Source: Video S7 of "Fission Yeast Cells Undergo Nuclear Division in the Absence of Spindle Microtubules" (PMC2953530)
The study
The authors treat fission yeast (Schizosaccharomyces pombe) with carbendazim (MBC), which depolymerises microtubules, and follow what the nucleus does. S. pombe normally has a closed mitosis, in which the nuclear envelope stays intact.

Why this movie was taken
To test whether filamentous actin matters for nuclear behaviour when there are no spindle microtubules. Cells are cdc11-119 (temperature-sensitive; blocks septation and cytokinesis at 36.5°C) carrying Cut11-GFP, a nuclear envelope marker that also accumulates on spindle pole bodies in early mitosis. Cells were held at 36.5°C in 50 µg/ml MBC for 3 h (a related figure legend says 2 h); latrunculin A, which depolymerises actin, was added 10 min before filming. They were filmed at 36.5°C in MBC plus 10 µM latrunculin A. Single panel, greyscale, many cells, one fluorescence channel. Stated interval 30 s for 40 min, though the file has only about 49 distinct frames, so the length shown is unsure. No clock is printed. Scale bar labelled 15, presumably µm.

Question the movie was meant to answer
How do the shape and Cut11-GFP signal of the nuclear envelope behave over time when both microtubules and actin are depolymerised?

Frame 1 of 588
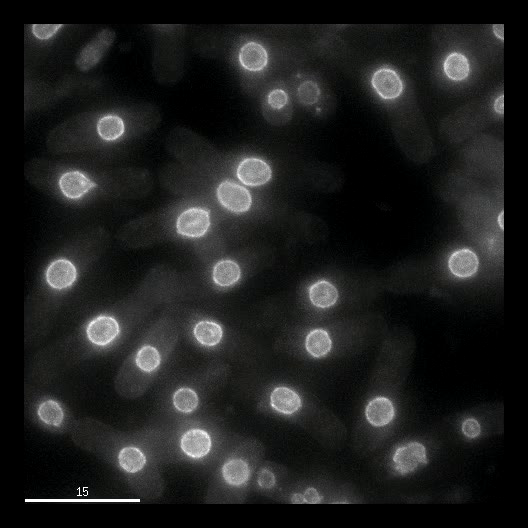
Each fission yeast nucleus is bounded by a double membrane studded with pores, and Cut11-GFP, a transmembrane nucleoporin, outlines it. In normal closed mitosis this envelope never breaks down: spindle pole bodies insert into it, with Cut11 concentrating around them, and an intranuclear spindle pushes them apart until the nucleus becomes a dumbbell and splits. Here MBC removes the spindle and the cytoplasmic microtubules that centre the nucleus, cdc11-119 prevents a septum from cutting through an undivided nucleus, and latrunculin A removes filamentous actin. The experiment asks whether the envelope can still remodel, and perhaps divide, without either polymer.

At the start most cells hold a single, closed nucleus with a smooth, nearly round rim about 3.5–4.5 µm across, as expected if spindle forces are absent. Without microtubules the pole bodies may stay together, so mitotic entry could show as one intense Cut11 spot rather than a pair; in the study's MBC-treated cells without latrunculin, such a spot outshines the rim about three- to fivefold. No nucleus measured here carries one, so I cannot place any of them in early mitosis; most are probably in interphase or between mitotic attempts. A few envelopes are already deformed: one tapers to a point along its cell's long axis, and another is lobed and crumpled. Several much smaller nuclei, some adjacent, might be products of earlier nuclear division, but a still frame cannot show how they arose.

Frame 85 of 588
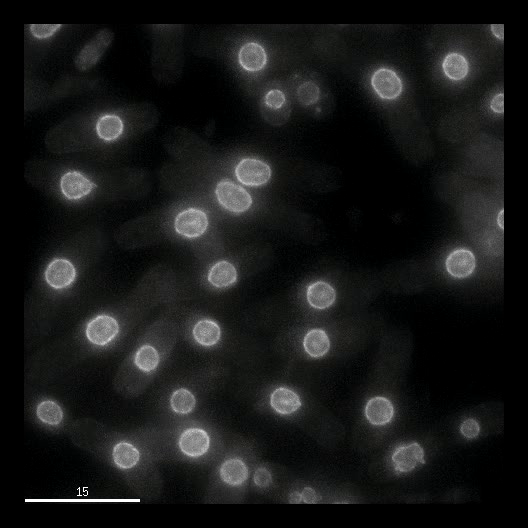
A few envelopes are changing shape locally while most of the population stays round, so the membrane can still be deformed under combined MBC and latrunculin. The clearest case is an oval nucleus in the lower middle of the group: its smooth rim gradually draws out at one end, and by now that end is a small point. The Cut11-GFP outline stays continuous around it, with no gap. The already tapered nucleus keeps its tip, and the crumpled one stays lobed, its folds rearranging slightly. In contrast, a nucleus beside the touching pair loses a shallow corner and rounds up, so small distortions can relax.

If both drugs are fully effective, microtubules and filamentous actin are not pulling out the point. Local membrane excess, or chromatin or a spindle pole body pressing from within, are possible causes, but Cut11 alone cannot separate them. No nucleus has divided, and I see no clear paired foci marking mitotic entry.

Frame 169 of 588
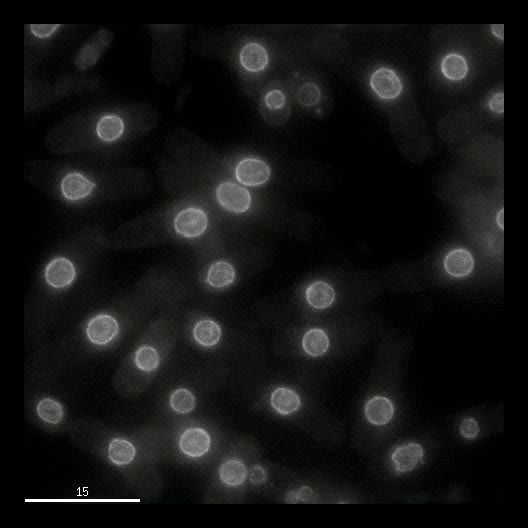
Envelope deformation is proving local and reversible: some nuclei relax while others develop new corners, and none divides. The oval nucleus whose point formed earlier loses that tip over the first half of this interval and ends with a smooth rim, so the point did not commit it to further elongation. Meanwhile a nucleus below the touching pair grows a small corner that persists, and one near the lower left becomes angular on one side, then partly softens.

If both polymers are gone, the relaxation is probably envelope tension restoring a rounder shape once a local push weakens, perhaps from chromatin or a spindle pole body. A tip rotating out of focus could look similar. The long-tapered and crumpled nuclei keep their overall forms, suggesting more lasting membrane excess or internal support there. Cut11-GFP outlines remain closed, and I still see no convincing paired foci, so nothing ties these changes to mitotic entry.

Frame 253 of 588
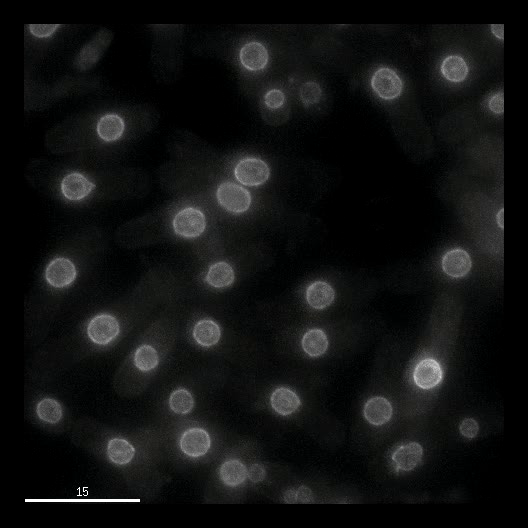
Envelope remodelling continues at a few sites without progressing to division, and it can recur on the same nucleus. The lower-middle oval nucleus, which had lost its point, develops a small corner again about midway through this interval and keeps it in reduced form. Repeated pushing from inside, by chromatin or a spindle pole body, on slightly slack membrane could explain this, but rotation of a fixed bump through focus could too. The corner on the nucleus below the touching pair sharpens, and the long-tapered nucleus keeps its tip.

The crumpled nucleus partly smooths into an oval with a short projection, so its folds are less fixed than I suggested. Cut11-GFP rims remain closed, with no convincing paired foci.

The bright nucleus that appears suddenly beside the lower-right cells is not a division product: its whole cell arrives with it, evidently drifting in. Its stronger Cut11-GFP signal probably reflects less previous bleaching or higher expression, not mitotic entry.

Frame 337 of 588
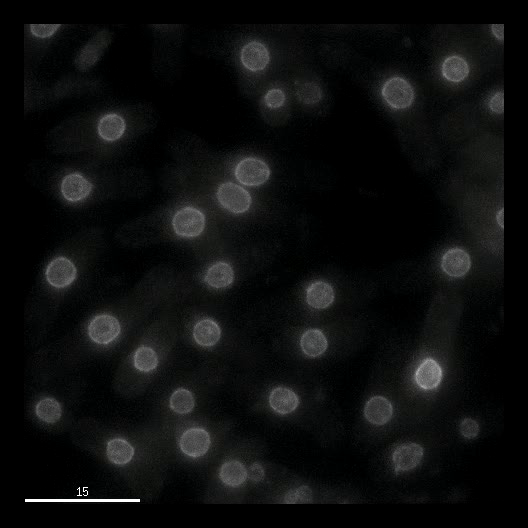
The long-tapered envelope is now relaxing: its tip is still clear early in this interval, then shortens to a blunt corner. I previously took that taper as a sign of lasting membrane excess or internal support, and this weakens that view. The corner on the nucleus below the touching pair softens too. If both polymers are gone, membrane tension probably rounds the envelope once a local push from chromatin or a spindle pole body eases, although a tip turning out of focus remains possible.

Meanwhile the bright nucleus that drifted in changes from round to egg-shaped, narrowing toward one end along its cell's long axis. It could be a new deformation, but this cell arrived recently and may still be tilting.

The upper-right nucleus shifts by almost 2 µm, apparently because its whole cell slides, so this is not evidence of nuclear transport. Cut11-GFP rims stay closed, without convincing paired foci, and no nucleus divides.

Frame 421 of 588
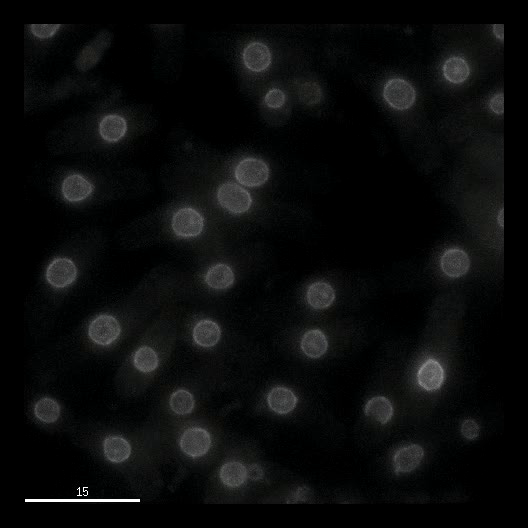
Envelope remodelling stays reversible, but one nucleus now departs from the smooth, closed rims seen so far. The round nucleus beside the bright one keeps a full Cut11-GFP outline through the first half of this interval, then its rim becomes interrupted at the lower side, and it ends looking notched there, with the remaining rim still curved. A vacuole or other organelle may be denting the envelope, or a membrane patch may have lost Cut11 or tilted out of focus. Without a nucleoplasmic marker, this does not show rupture.

The long-tapered nucleus regains a small tip and ends as a blunt point, so its earlier relaxation was temporary. The lower-middle oval shows a corner again, then rounds up, while the crumpled nucleus loses part of its projection. If both polymers are gone, such cycles probably reflect changing internal pushes or membrane slack, though rotation could contribute. The bright nucleus remains egg-shaped. No nucleus divides, and I see no convincing paired foci.

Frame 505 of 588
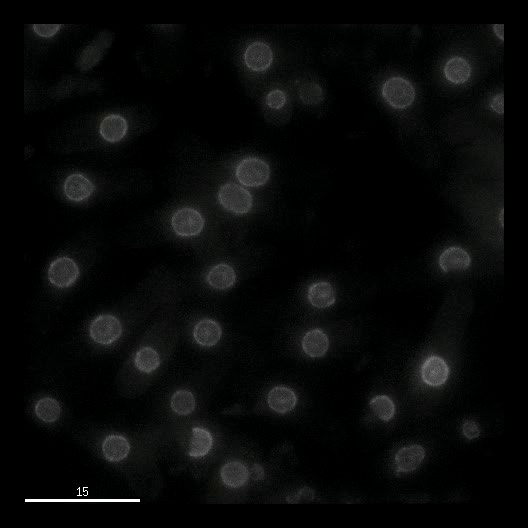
Loss of the envelope outline on one side is no longer confined to a single nucleus. The nucleus beside the bright one stays notched and its profile keeps shrinking. A round nucleus near the crumpled one's row, at the lower left of centre, loses its left edge in steps and becomes a half-moon, its profile falling by about a quarter. By the end, the right-hand nucleus above the bright one has a concave bite on its lower side, and the upper of the two round nuclei in the right half turns angular at its lower right.

The Cut11-GFP haze over the nuclear face is missing within the bites, yet the half-moon nucleus has lost no extra total signal compared with intact nuclei fading alongside it, and its remaining rim brightens. The envelope protein is therefore probably being displaced into a smaller profile, not lost or hidden. An enlarging vacuole or other body pushing the envelope inward or aside would fit, possibly as cells deteriorate under the drugs and heat; tilt or partial collapse of the nucleus could also contribute. Rupture remains untested without a nucleoplasmic marker.

Elsewhere, the bright nucleus rounds up, so its egg shape was temporary. Most rims stay closed, with no convincing paired foci. The half-moon has no visible partner, so it is not evidence of division.

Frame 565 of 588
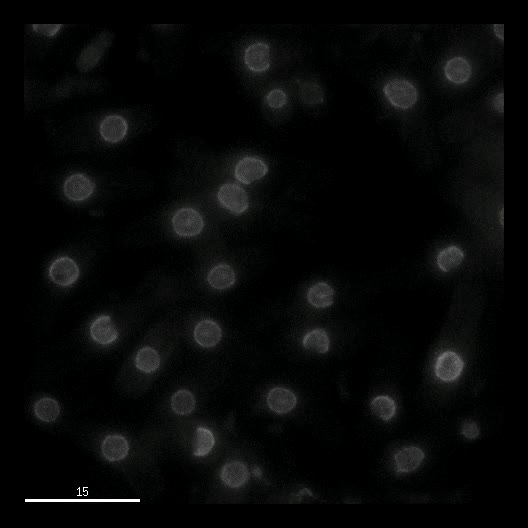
One-sided indentation is now spreading through the population, and no affected nucleus clearly recovers its former size. The nucleus left of the group's centre acquires a bite at its upper side and keeps it. The lower of the two round nuclei in the right half loses its lower edge, and the bite then deepens; the upper one is notched on its right side, a notch that then becomes shallower. The right-hand nucleus shrinks further in profile, and the uppermost round nucleus ends flattened on one side.

The upper nucleus of the touching pair is sharply indented midway, then its concavity flattens into a straight edge with a corner. This is reshaping, not refilling, because its profile keeps getting smaller. The nucleus notched earlier beside the bright one likewise looks rounder, but stays about one third smaller in profile than before it was notched.

For most indented nuclei measured, total Cut11-GFP falls only as it does in intact nuclei, so the protein appears to be retained while the envelope is displaced or compacted. A body such as a swelling or moving vacuole pressing on a flexible envelope would explain this, but nothing marks one here, and tilt or collapse of the nucleus could contribute. Heat and drug stress might explain why so many nuclei are affected late.

The half-moon persists without a partner. No nucleus divides, and I see no convincing paired foci.

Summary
The fission yeast nuclear envelope normally stays closed while an intranuclear spindle stretches and splits it. MBC removes the microtubules here, latrunculin removes F-actin and cdc11-119 blocks septation, leaving membrane, chromatin and internal pressure to set nuclear shape.

The file holds only 21 different exposures, each repeated for 28 frames; the other small changes are compression. They span 10 min at the stated 30 s, or 40 min if the stated length is right and the interval was 2 min. Times below give both. At the start most nuclei were single, smooth and nearly round, with a few tapered or crumpled. From frame 85 (1.5 or 6 min), small points formed and relaxed on individual nuclei. The long-tapered nucleus blunted by frame 337 (6 or 24 min) and was nearly round at the end, and the crumpled one smoothed. One-sided indentations appeared by frame 421 (7.5 or 30 min) and affected several more nuclei by frame 565 (10 or 40 min), changing shape without regaining the lost profile. Cut11-GFP dimmed throughout. No nucleus divided.

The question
With both polymers depolymerised, most envelopes stay closed and roundish, deform only locally, and do not divide (frames 1, 169, 337). Late, several become notched or half-moon shaped (frames 421, 565). Cut11-GFP stays at the rim and fades gradually. A cell that drifted in late arrived about as bright as the others were at the start and then faded at a similar rate, so bleaching probably explains most of the fading. I saw no convincing paired foci, and no tracked rim carried a single intense focus.

The movie answers the descriptive question fairly clearly, but the role of actin only partly. In the study's MBC-only movie (Video S2), one nucleus with an intense focus becomes ruffled and lobed from about 10 min and separates into two bodies by about 35–40 min. None of that happens here, which fits a need for actin; a published commentary reports that this nuclear fission requires filamentous actin (PMC2953529). But S2 shows one chosen cell already carrying that focus, whereas nothing shows that these nuclei entered mitosis while filmed. If this movie lasts only 10 min, it is too short to expect division. Depolymerisation is also not confirmed.

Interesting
1. About eight nuclei are indented by frame 565, whereas none is clearly so at frame 337. Profiles shrink, by up to about 40%, while total Cut11-GFP falls little or no faster than in intact nuclei, so envelope protein is probably displaced or compacted, not lost. A swelling vacuole may be pressing on the envelope, or stressed cells may be deteriorating. I am confident of the late rise and unsure of the cause; tilt could contribute. A vacuole dye, a nucleoplasmic GFP, z-stacks and cells given only heat, MBC or latrunculin would test this.

2. The tapered tip shortens, partly returns and is nearly lost (frames 1, 337, 421, 565). Chromatin or a spindle pole body may push from within, without cytoskeletal filaments. Confidence is moderate, because rotation could mimic it. Imaging spindle pole body and histone markers in 3D, with F-actin and tubulin reporters, would test this.

3. Some small nuclei lie close together from frame 1. They might come from unequal nuclear division in MBC before latrunculin was added. Confidence is low, since they may lie in separate, tilted or dying cells. Filming from MBC addition with DNA and cell-wall markers would show their origin.

